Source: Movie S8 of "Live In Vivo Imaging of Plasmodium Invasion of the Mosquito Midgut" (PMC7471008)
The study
The authors mount whole, live, blood-fed Anopheles gambiae females (head, wings and legs removed) and image the midgut through the cuticle by confocal microscopy, to follow Plasmodium berghei ookinetes and the mosquito's responses.

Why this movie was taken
To look at hemocytes (mosquito blood cells) at the basal surface of an infected midgut. Females were fed a dye that labels midgut cells (CFDA-SE, green) and injected with the lipophilic dye DiD to label hemocytes (cyan); the next day they fed on a mouse infected with P. berghei-mCherry (ookinetes, red; some look pale pink or white in A). Two clips, labelled 8A and 8B, are shown one after the other: A is a wider field (scale bar 30 µm), B a closer view (scale bar 5 µm). A clock is printed at lower left; it may restart between clips. Z-stacks had 1 µm steps, about 60 µm deep, at room temperature (22°C); the frame interval for this movie is not stated. No uninfected control is shown.

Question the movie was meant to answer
What do the labelled hemocytes do over time at the infected midgut, and how do their positions relate to those of the ookinetes?

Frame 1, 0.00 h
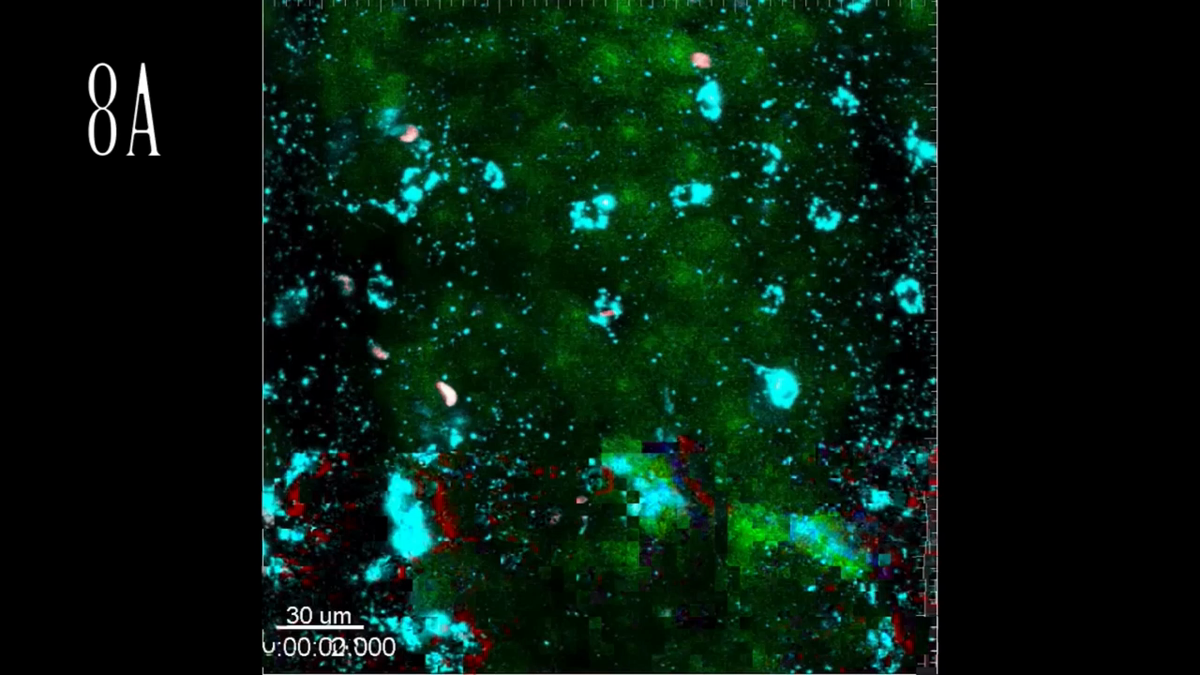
The mosquito midgut is a single epithelial layer, with the blood meal on one side and a basal lamina bathed in hemolymph on the other. *Plasmodium* ookinetes must cross this layer and settle beneath the lamina to become oocysts. In other studies, invaded cells undergo nitration, and hemocytes reaching the basal surface release microvesicles that promote complement (TEP1) attack on the parasites. This movie asks whether hemocytes patrol, stay put or gather near ookinetes.

At the start, well over a dozen DiD-labelled hemocytes are scattered across the weakly CFDA-labelled gut rather than massed at one site. Many are patchy rings about 10–15 µm across, probably dye-loaded membranes and vesicles around an unlabelled nucleus. One bright, rounded cell extends a thin process, suggesting adhesion or probing. The many DiD specks could be hemocyte-derived vesicles, but free dye or debris is equally possible.

A few compact, sometimes curved mCherry ookinetes lie among them. One overlaps a hemocyte and several have one nearby, yet in a projected stack overlap does not prove contact or engulfment. The blocky lower region is corrupted by video decoding, so its mCherry-like streaks should not be counted as parasites. Motility and recruitment cannot be judged yet.

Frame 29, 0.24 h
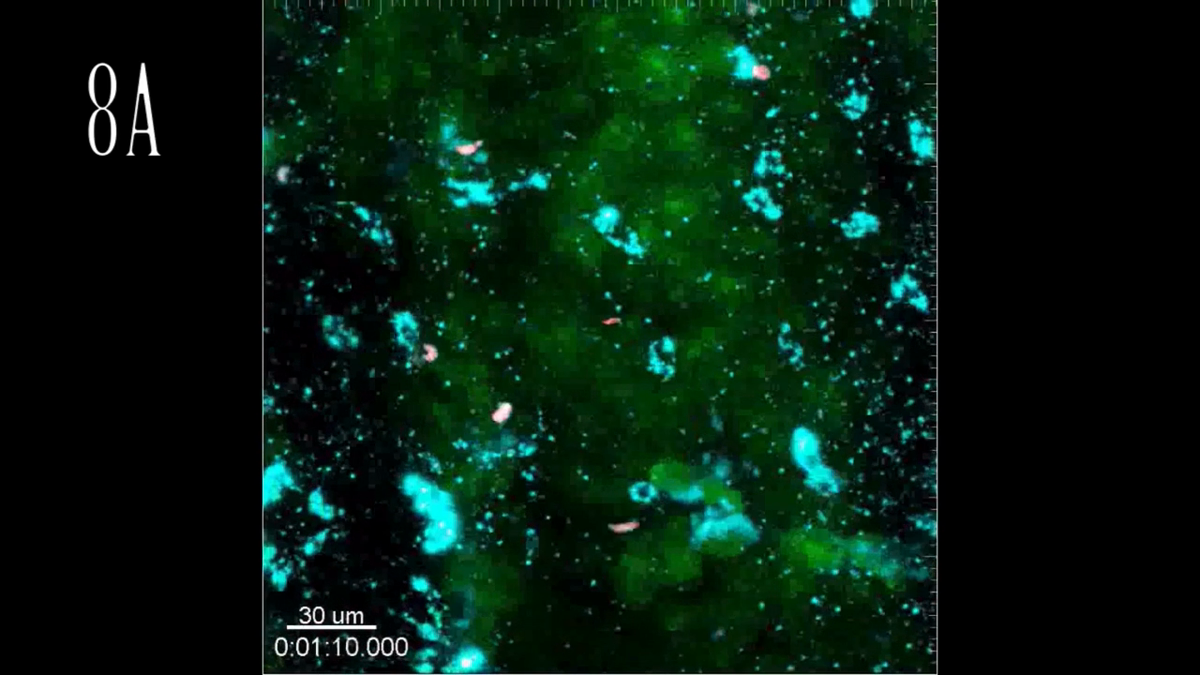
Hemocytes are moving and reshaping individually at the gut surface, probably crawling. Most ookinetes share a shift of about 20 µm, fitting gut movement, yet nearby hemocytes travel different distances and directions. The bright rounded hemocyte stretches to roughly 25 µm and advances beyond that shift, while a ring-like cell becomes two-lobed, both suggesting cytoskeletal remodeling.

The hemocyte overlapping a thin ookinete is now about 20 µm away, arguing against engulfment or stable attachment. This ookinete barely follows the common shift, so it may be gliding or lie at another depth. Two dim ookinetes that began nearly 30 µm apart come to lie over one another within the first few images, and a hemocyte then sits beside them. Encounters therefore form and dissolve without obvious gathering, and chance remains possible.

The now-intact lower region reveals a curved ookinete near a small DiD ring; the large DiD masses could be hemocyte clusters or other dye-loaded tissue. The clock's 1:10 most likely means hours and minutes, because its steps of five units would be too short in seconds for a 60-slice stack. Hemocyte travel of tens of micrometres is then a matter of about an hour.

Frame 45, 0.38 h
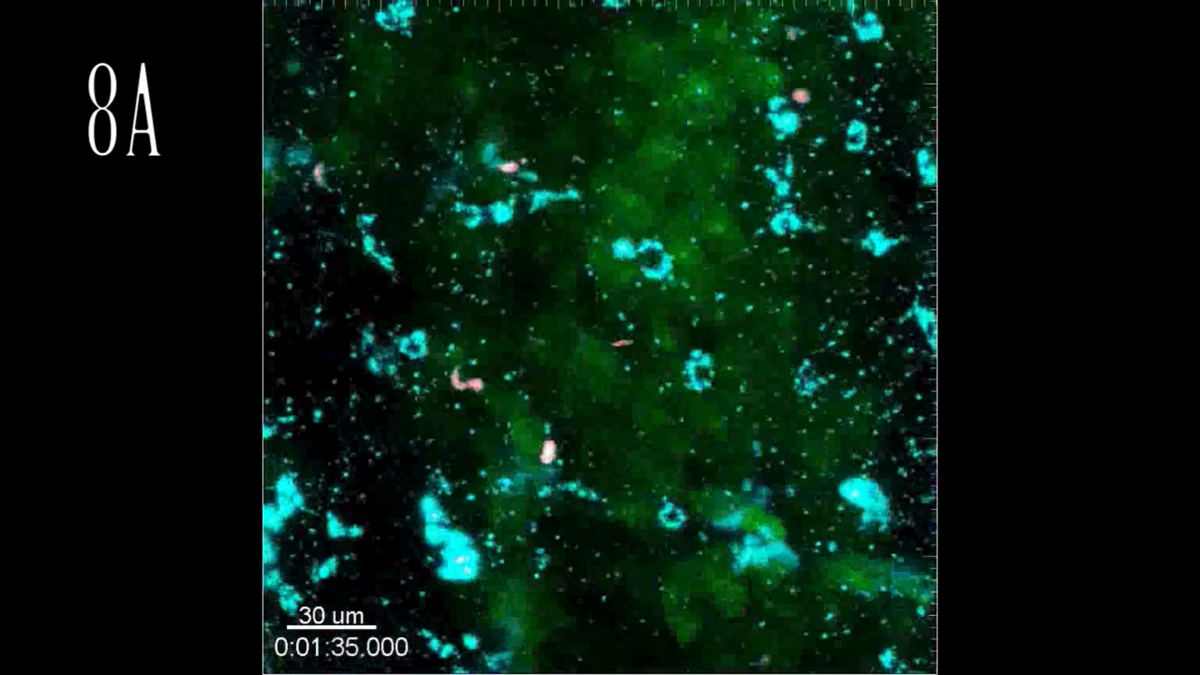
The ookinetes are themselves motile, so parasites as well as hemocytes break up these encounters. The curved ookinete near the small ring-like hemocyte bends from a rod into a tight C, edges closer, then disappears. No mCherry appears in that hemocyte, so the parasite most likely glided out of the imaged depth; lysis is possible but leaves no visible trace here. The two overlapping ookinetes slide partly apart, going from one compact body to a joined S, and their gap from the adjacent hemocyte roughly doubles to over 20 µm. Known ookinete gliding, driven by actin–myosin, would explain such bending and sliding.

Hemocytes still crawl individually against the gut's common shift of about 15 µm. One slides past a rounded ookinete to its other side without visibly wrapping it, and the bright hemocyte shortens and rounds up again. The two-lobed cell opens into a ring with an attached lobe, though this may be two touching cells. This looks more like passing surveillance than recruitment or phagocytosis.

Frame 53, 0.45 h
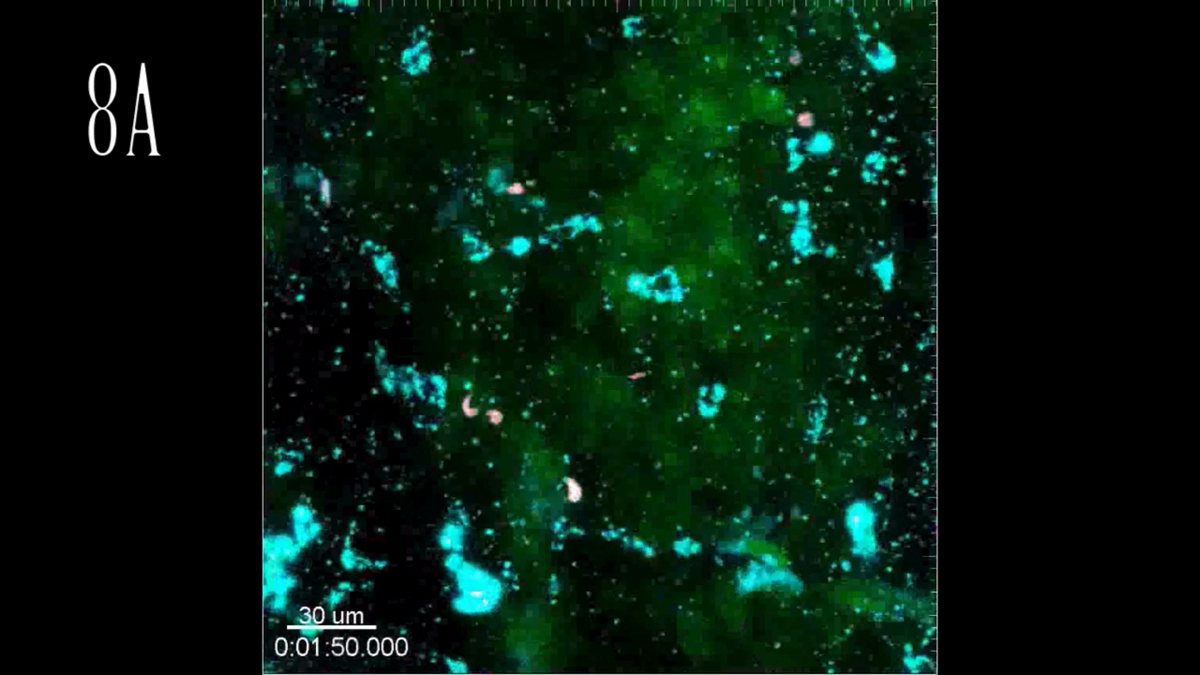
The hemocytes beside the S-shaped pair of ookinetes reshape and approach it, the clearest approach in this interval. A ring-like cell and its fainter neighbour join into one patchy DiD-labelled band about 20–25 µm long, and the gap to the nearer parasite narrows from about 12 to 7 µm. This fits active spreading, though adhesion between the two cells is unproven, and one approach cannot distinguish chemotaxis from chance.

The S itself parts into its two ookinetes, one curved and one rounder, now about 10 µm apart. Both stay bright, giving no sign of lysis. A nearby ookinete bends from oval to bean-shaped, so it is probably still motile.

Elsewhere hemocytes change shape without gathering. The parasites shift about 7–8 µm in one region but 11–15 µm in another, suggesting the gut wall deforms unevenly, perhaps by muscle contraction. Unequal displacement alone is therefore weaker evidence for crawling than I suggested.

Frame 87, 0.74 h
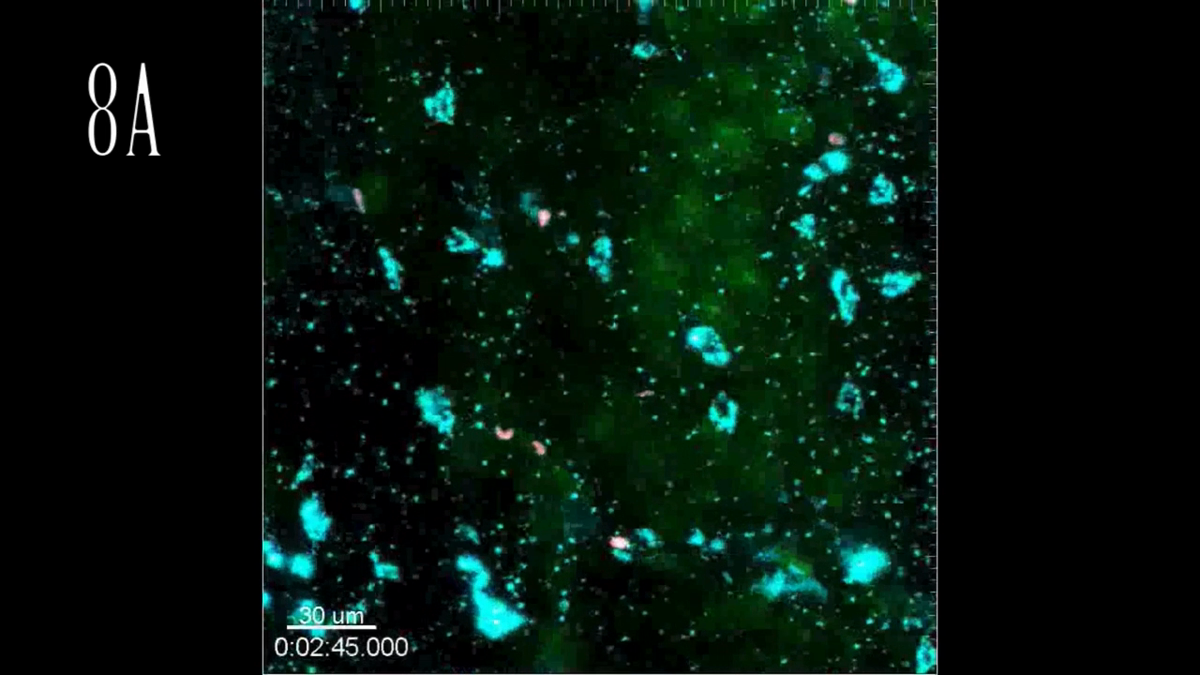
The approach I singled out last time has not held, which weakens any case for directed attack. The band-like hemocyte stretched toward the curved ookinete, then drew back into a compact body while the paired parasites moved on, widening the gap to roughly 15 µm. Their own separation grows slightly and neither dims.

Several other stretched hemocytes also shorten, as expected if they retract adhesions between crawling steps. The two-lobed one compacts into a single oval and moves as a unit, favouring one cell over two. It travels about 25 µm, whereas a nearby ring-like hemocyte and the thin ookinete both shift only 6–7 µm. That shared small shift suggests these two ride the same local tissue, making active gliding by the thin ookinete less likely.

The brightest ookinete moves about 21 µm, passing from curved through teardrop to round, but the paired parasites shift 16–18 µm with it. Most of its travel is therefore shared gut movement, leaving only about 6 µm that gliding could explain. It now abuts a DiD patch from a broken chain that has shifted the opposite way, so labelled material and parasite have closed this gap together, although contact in depth is unproven.

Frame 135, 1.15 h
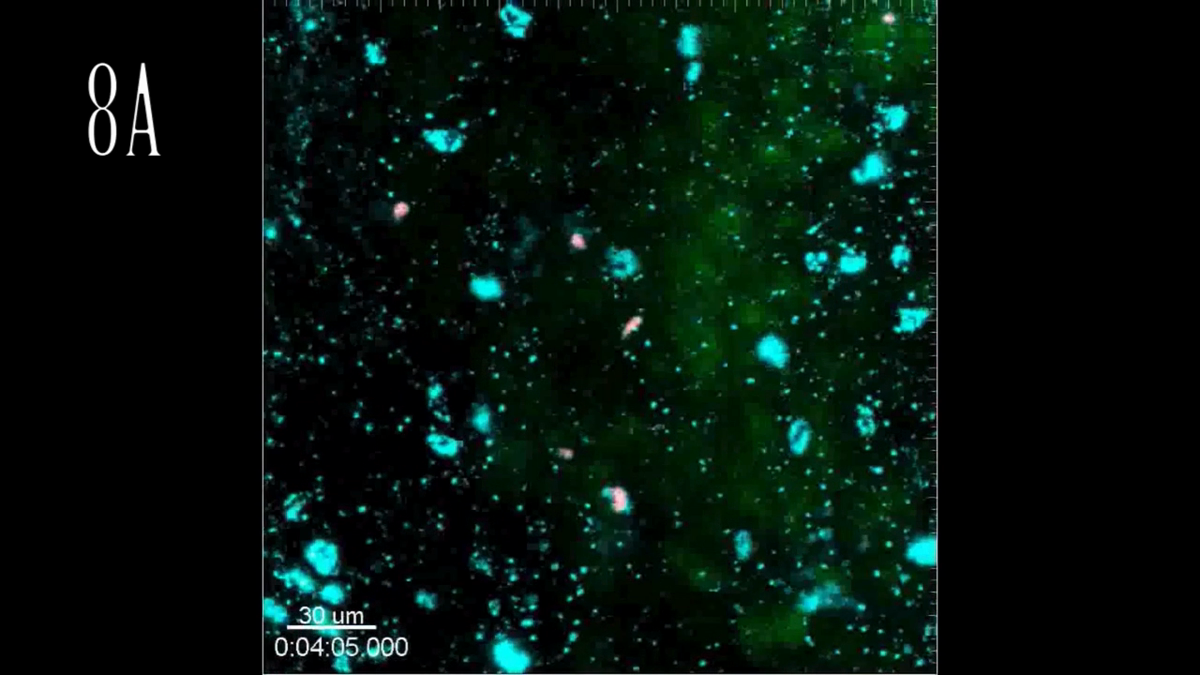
The paired ookinetes part company, the clearest parasite motility so far. The curved one travels about 56 µm, flexing from C to rod, while its partner shifts only about 10 µm and dims, perhaps sinking out of the imaged depth. Their separation grows from roughly 13 to nearly 50 µm. Read as hours and minutes, the clock puts nearly all of this in the last 20 minutes or so, with single five-minute steps of 7–15 µm. That is 2–3 µm/min of net travel, below the roughly 5–7 µm/min reported for ookinete speed in living midguts (PMC4286792), so gliding needs no help from a faster process.

The brightest ookinete keeps its DiD-labelled neighbour. It first separates slightly, then within one five-minute step both jump about 17 µm against the prevailing drift and overlap. The curved ookinete surges in that same step but in a different direction, while the partner between them hardly moves, which argues against one rigid tissue shift. Hemocyte adhesion, or a parasite gliding with DiD membrane attached, would fit this most persistent association yet. The ookinete stays bright, with no sign of lysis.

Elsewhere, hemocytes compact without gathering. The former band resolves into two bodies, so my "active spreading" was more likely two neighbouring cells briefly touching.

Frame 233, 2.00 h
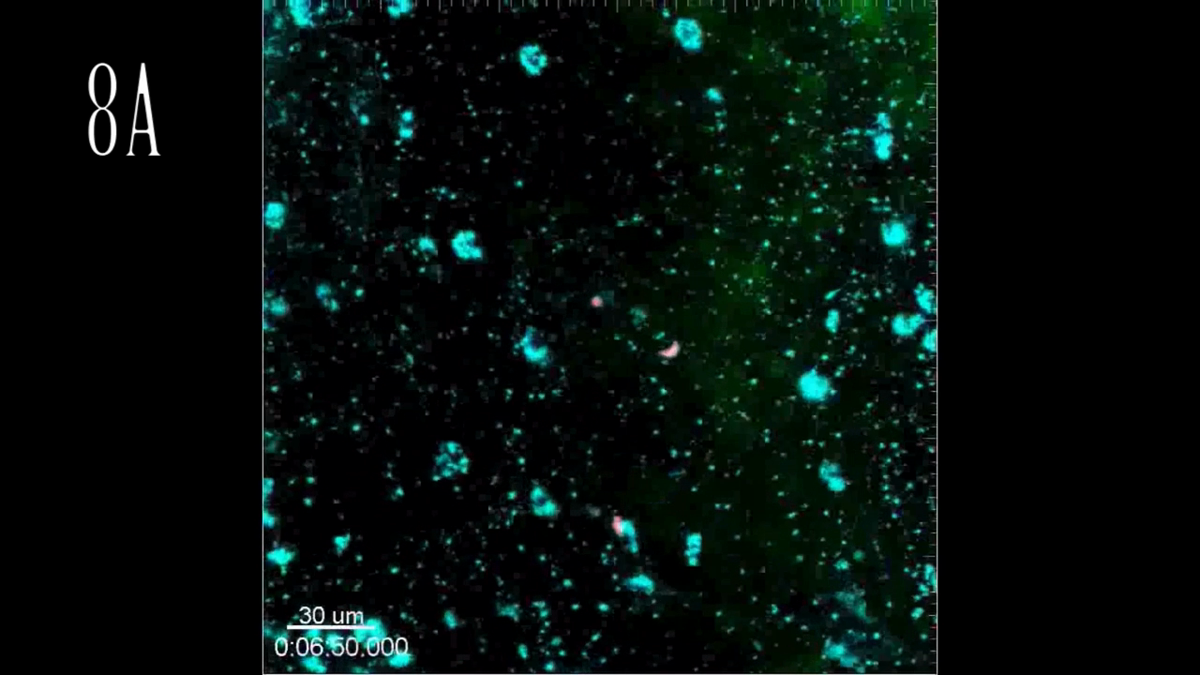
One hemocyte now visits two ookinetes in turn. It passes over the curved ookinete at about 4:35–4:40, leaves, and travels roughly 90 µm in two hours until it abuts the brightest ookinete by 6:50. Its short steps make its identity fairly secure. The pace, under 1 µm/min, suits crawling, and the curved ookinete it left behind shifts far less over the same time.

The association I called most persistent was transient. The brightest ookinete stretches into a spindle, and its first DiD-labelled neighbour separates, briefly returns, then falls about 20 µm behind before the visitor arrives. The parasite stays compact and mCherry-positive, so this looks like serial encounters rather than engulfment or DiD membrane carried along.

The two central ookinetes approach to about 20 µm, then separate to nearly 30 µm, and one bends from rod to crescent. In the later part they shift under about 10 µm, while another hemocyte reverses by roughly 20 µm. Such opposed paths cannot be one rigid gut shift; hemolymph flow or uneven wall deformation may still contribute.

A further ookinete fades and disappears as midgut CFDA also dims, favouring a depth change over lysis. Hemocytes still do not gather.

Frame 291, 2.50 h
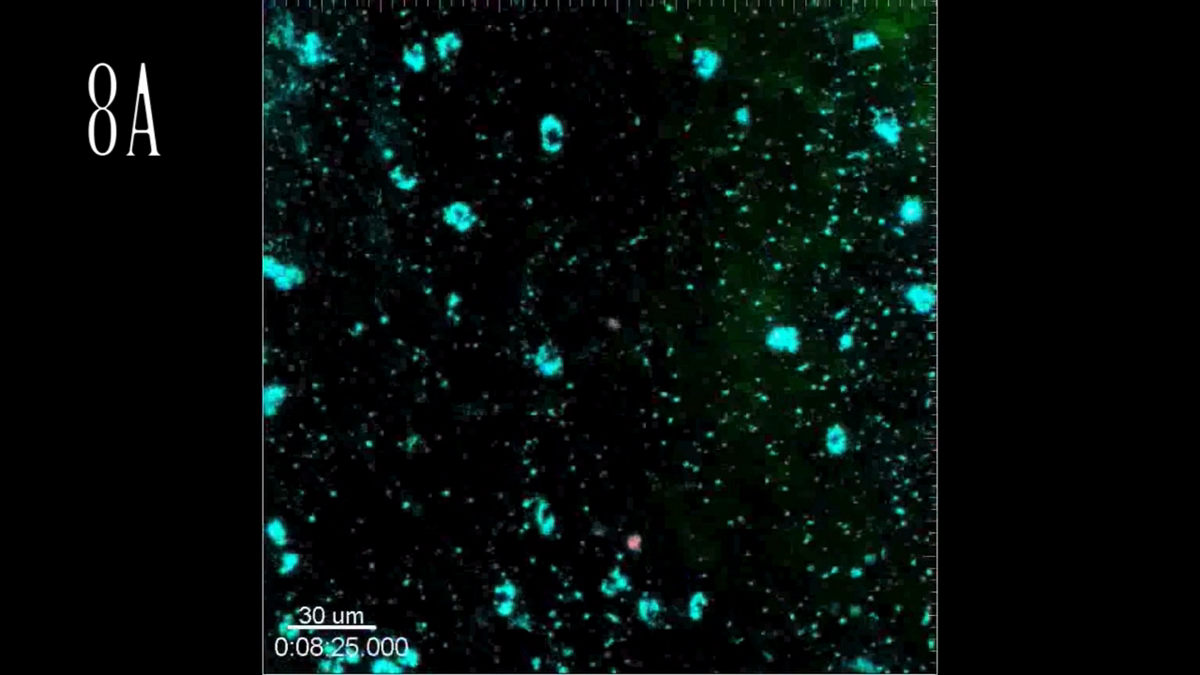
The hemocyte now beside the lower ookinete works its way around the parasite and then leaves, so this too looks like a passing encounter. It goes from beside the ookinete to the far side, overlaps it, emerges opposite, and finally sits about 14 µm away. The ookinete rounds up but keeps its mCherry signal, so there is no sign of engulfment or lysis, although surface probing or deposited vesicles could go unseen.

The central crescent ookinete shrinks and vanishes, its faint DiD-labelled neighbour vanishes too, and the round ookinete dims. Joint loss across both labels favours tissue moving out of the imaged depth over killing. A crescent-shaped hemocyte briefly swings to within about 17 µm of the dimming parasite, then falls back.

The bright hemocyte moves about 19 µm while a smaller DiD body beside it travels the opposite way, supporting independent movement by crawling or hemolymph flow. Hemocytes still do not gather at the parasites.

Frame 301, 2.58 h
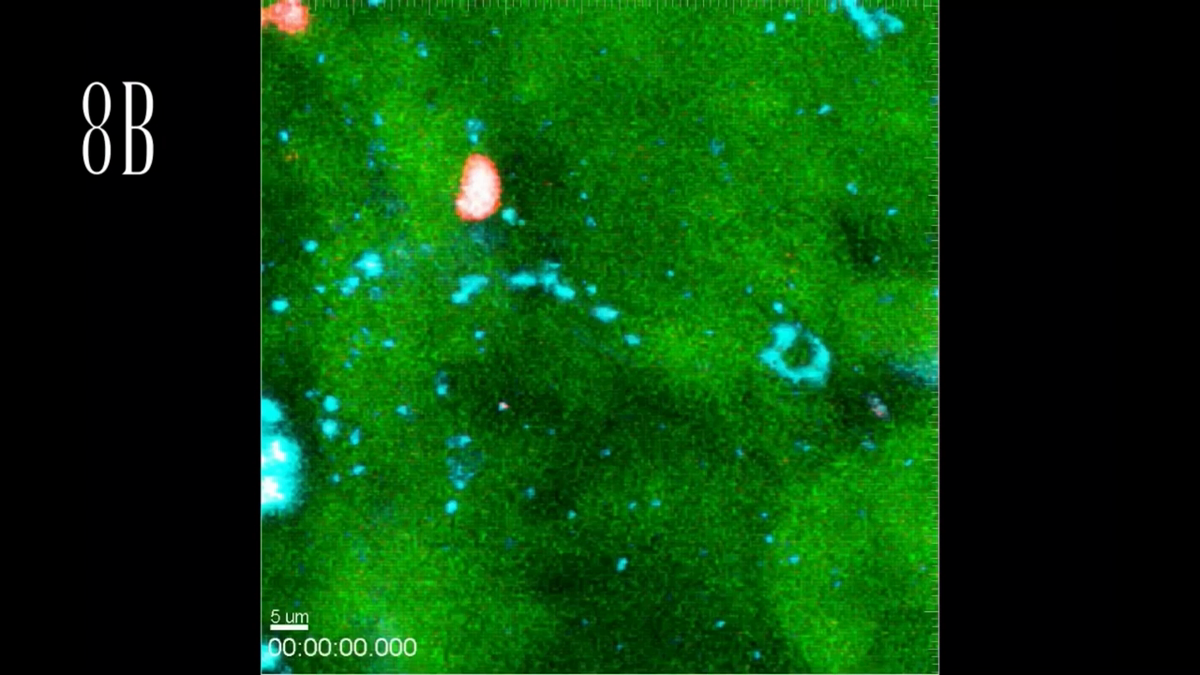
The closer clip returns to cells already seen in the wide view rather than to a new site. Its ookinetes, DiD chain, ring-like hemocyte and large DiD mass match the wide clip at about 1:40 on that clock, and the restarted clock counts from there. The central parasite is therefore the brightest ookinete, and the one partly in view at the corner belongs to the curved and rounder pair. What follows re-examines the same encounters in finer time steps and is not a second, independent case.

The central ookinete is a compact oval about 6 by 9 µm, and no hemocyte surrounds it. The nearest clear hemocyte is a ring about 9 µm wide, probably labelled membranes and vesicles around an unlabelled nucleus, nearly 50 µm away. A broken DiD chain about 25 µm long passes within roughly 7 µm of the ookinete, and one small dot almost touches it. The chain could be a hemocyte process or shed vesicles, but also dye clinging to tissue. The parasite's white core is probably signal saturation, not proof of DiD uptake.

CFDA labelling looks stronger here, partly through brighter display, but patchy, fitting varied dye loading or an uneven wall, so the darker zones need not be damaged cells.

